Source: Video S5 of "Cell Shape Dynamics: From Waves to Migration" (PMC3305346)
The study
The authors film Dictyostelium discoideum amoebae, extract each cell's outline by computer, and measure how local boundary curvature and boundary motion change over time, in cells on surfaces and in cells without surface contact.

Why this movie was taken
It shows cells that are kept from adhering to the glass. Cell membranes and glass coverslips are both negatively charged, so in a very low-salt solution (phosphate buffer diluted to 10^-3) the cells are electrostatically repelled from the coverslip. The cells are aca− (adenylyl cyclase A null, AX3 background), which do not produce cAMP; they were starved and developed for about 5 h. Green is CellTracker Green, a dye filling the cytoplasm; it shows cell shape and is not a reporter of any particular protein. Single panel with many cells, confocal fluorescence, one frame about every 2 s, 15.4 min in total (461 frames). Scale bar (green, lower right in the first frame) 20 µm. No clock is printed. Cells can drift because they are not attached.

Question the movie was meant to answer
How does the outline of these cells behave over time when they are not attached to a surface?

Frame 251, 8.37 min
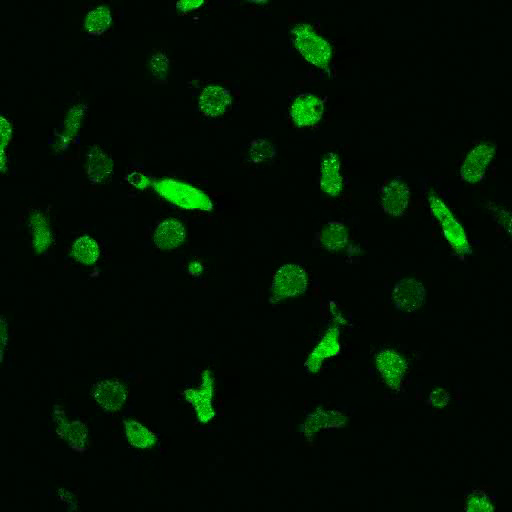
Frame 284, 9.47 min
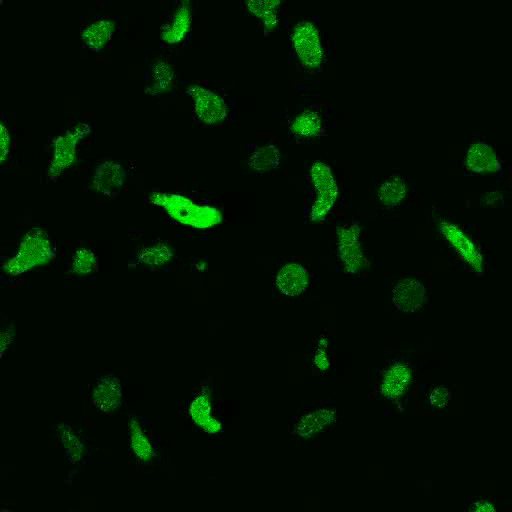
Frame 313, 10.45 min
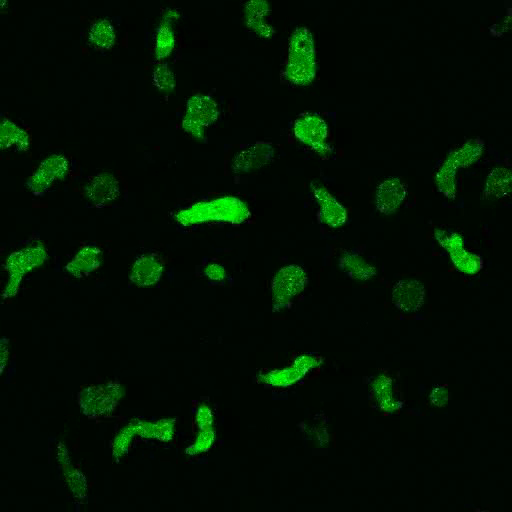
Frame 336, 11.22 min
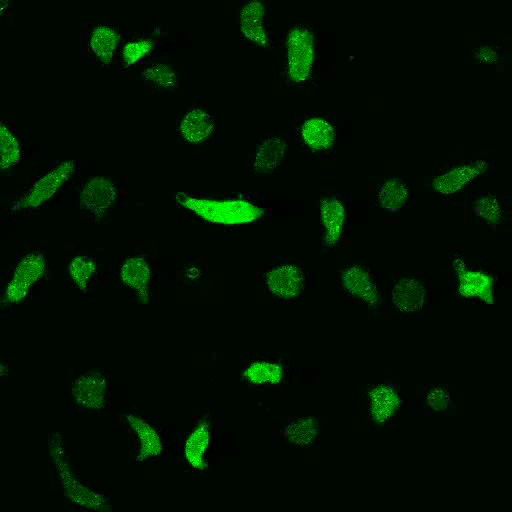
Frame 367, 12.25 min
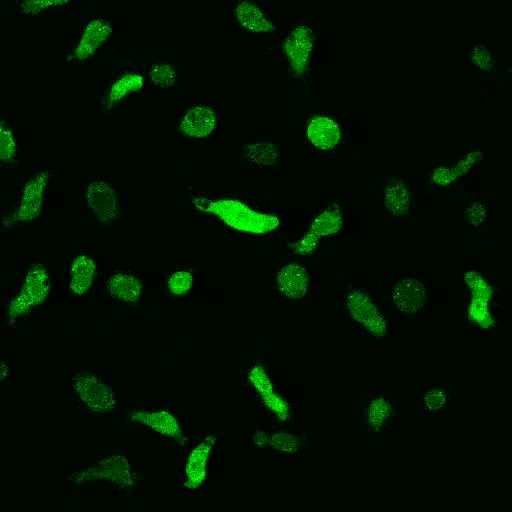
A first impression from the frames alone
Neighbouring cells travel in opposite directions at the same moment, so one uniform flow cannot be carrying them. Seen: from 9.68 to 11.42 min the brightest cell moves right by roughly 8 µm. The lower-centre cell moves left by roughly 15 µm, and the round cell below the brightest one also goes down and left. Earlier (3.7-6.9 min) the brightest cell moved down its own axis at about 8 µm/min. It then turned and moved right along its new axis. Later the lower-centre cell reverses its sideways motion and heads down and right. Distances are my estimates from the contact sheets. Inference: displacement follows each cell's body axis, so self-propulsion explains the paths better than drift. This weakens the weak-flow option in the notes, although a small common drift could still add the shared downward component.

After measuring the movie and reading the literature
Unattached amoebae move against their own surface bumps
Amoebae kept off the glass do not simply drift: two neighbours went opposite ways at once, and most elongated cells travelled away from the direction in which bumps ran along their sides, although most also shared a heading and a few round cells stayed in place as if held.

Dictyostelium cells that cannot grip the glass might be expected to drift with the fluid. The first reader saw two neighbours going opposite ways and inferred self-propulsion. The sighting holds and the inference is supported, but more narrowly than it was put.

First the limits. There are no beads and no contact images, and an adherent control could not be run on the paper's S4 clip. Whether these cells swim through fluid or slip along the glass is therefore untested.

Between frames 290 and 342 the brightest cell moved 8.5 µm right and the lower-centre cell 14.4 µm left. Both ends of each shifted, so this is travel, although changing slice area inflates the second figure. Opposite paths alone are weak proof: random wandering of a free cell could reach about 3 µm per axis in that time.

The stronger test asks whether a cell's own activity predicts its direction. Bumps run along the sides of these cells. In 208 of 263 half-minute segments, and in the majority of segments in 43 of 50 elongated cells, displacement was opposite to the bumps; 6 cells went against this. Wave direction in one segment also predicted displacement in the next, in 180 of 255, and still did after subtracting the common motion, though more weakly (64%). The two featured cells are mirror images. A current has no reason to respect the way a cell's waves run.

Are the bumps planted feet? Results are mixed. A crude test relative to the glass found no bias. Removing the lasting cell shape, bumps ran rearward in 142 of 216 moving segments, were nearly still in 43 and ran forward in 31. Most cells are not visibly planted, but slipping contact remains possible.

Two corrections matter. The field is not directionless: 15 of 18 movers in the window went down, and close moving pairs are parallel far more often than opposed, 124 to 25. A joint fit gives 3.4-5.7 µm/min of propulsion plus about 1 µm/min of shared downward motion, whose cause is open. And not every cell is free: 4 of 24 long tracks wander far less than an unbound sphere would, so they are held and cannot serve as beads.

The paper reports the waves, a mean speed of 8 µm/min and the idea that waves could permit swimming, but its Fig. 2 aligns centroids to remove drift, and Text S1 adds no paths. Van Haastert had shown eight detached cells swimming at 3 µm/min with rearward bumps. What is left is a count across one field, and an unexplained shared heading.

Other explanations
(a) One uniform flow as main cause: about 5%; contradicted by opposite travel and by wave direction predicting displacement; yet a common component near 1 µm/min remains, and held cells cannot report flow. (b) Swirling local flow: about 3%; pair correlation 0.09 below 25 µm, 0.03 at 25-50 µm, about 0 beyond; it does not predict wave direction. (c) Brownian motion: a free 4.7 µm sphere gives about 3 µm rms per axis in 1.8 min, so the 8.5 µm alone is weak evidence; MSD exponents 1.84 and 1.55 for 101 and 90 argue against it. About 2%. (d) Self-propelled gliding or crawling with weak contact rather than swimming: not excluded, perhaps 40% of the self-propelled case; supported by one focal plane near glass, held round cells, the 43 near-still segments and the null; opposed by rearward bumps in most cells. (e) Shape or slice artefact: both ends translate; about 5%. (f) Shared heading from flow, flow alignment or an unreported gradient: open.

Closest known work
PMC3212573 (Van Haastert 2011; passages opened) is nearest: 8 detached Dictyostelium cells swim forward at about 3 µm/min with persistence, and bumps move rearward at about 13 µm/min. Same: forward travel with rearward bumps. Different: cells detached from a tail anchor and sinking, not charge-repelled. Left as new: the segment-by-segment test across 50 cells of a low-salt field, the shared heading and the held round cells. PMC3770602 (Howe 2013; opened): amoebae swim in Ficoll by shape change; it says earlier work found projections stationary to the medium, which my 43 near-still segments resemble and the 142 rearward ones do not. PMC3305346 (source): waves and the swimming hypothesis. PMC12148041 (abstract only): fly fat body cells swim by rearward actomyosin waves.

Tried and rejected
Crude lab-frame bump test: null (median 0), kept as adverse. The earlier '98% rearward in the lab frame' was partly circular, because the front was defined by the wave; replaced by 142 of 216 scored against travel. Tail skewness as polarity: 51%, no effect, no positive control. Within cell 101 alone wave strength and speed do not correlate (rho -0.08, 9 segments), and it stalled (-0.6 µm/min) in one segment while waves continued. Up-facing fronts: at the loosest threshold 24 segments still moved down on average (+0.59 µm/min, 46% up); strict threshold only 6 segments, 67% up. Round cells as flow tracers: rejected, since 4 of 24 long tracks (12, 15, 23, 64) have 6-min MSD of 0.1-4.3 µm² against about 17 for a free near-wall sphere. S4 adherent control: script failed and its scale was misread; the clip keeps the cell centred, so no lab frame. My wave speeds are below the paper's 36 µm/min and are used for sign only.

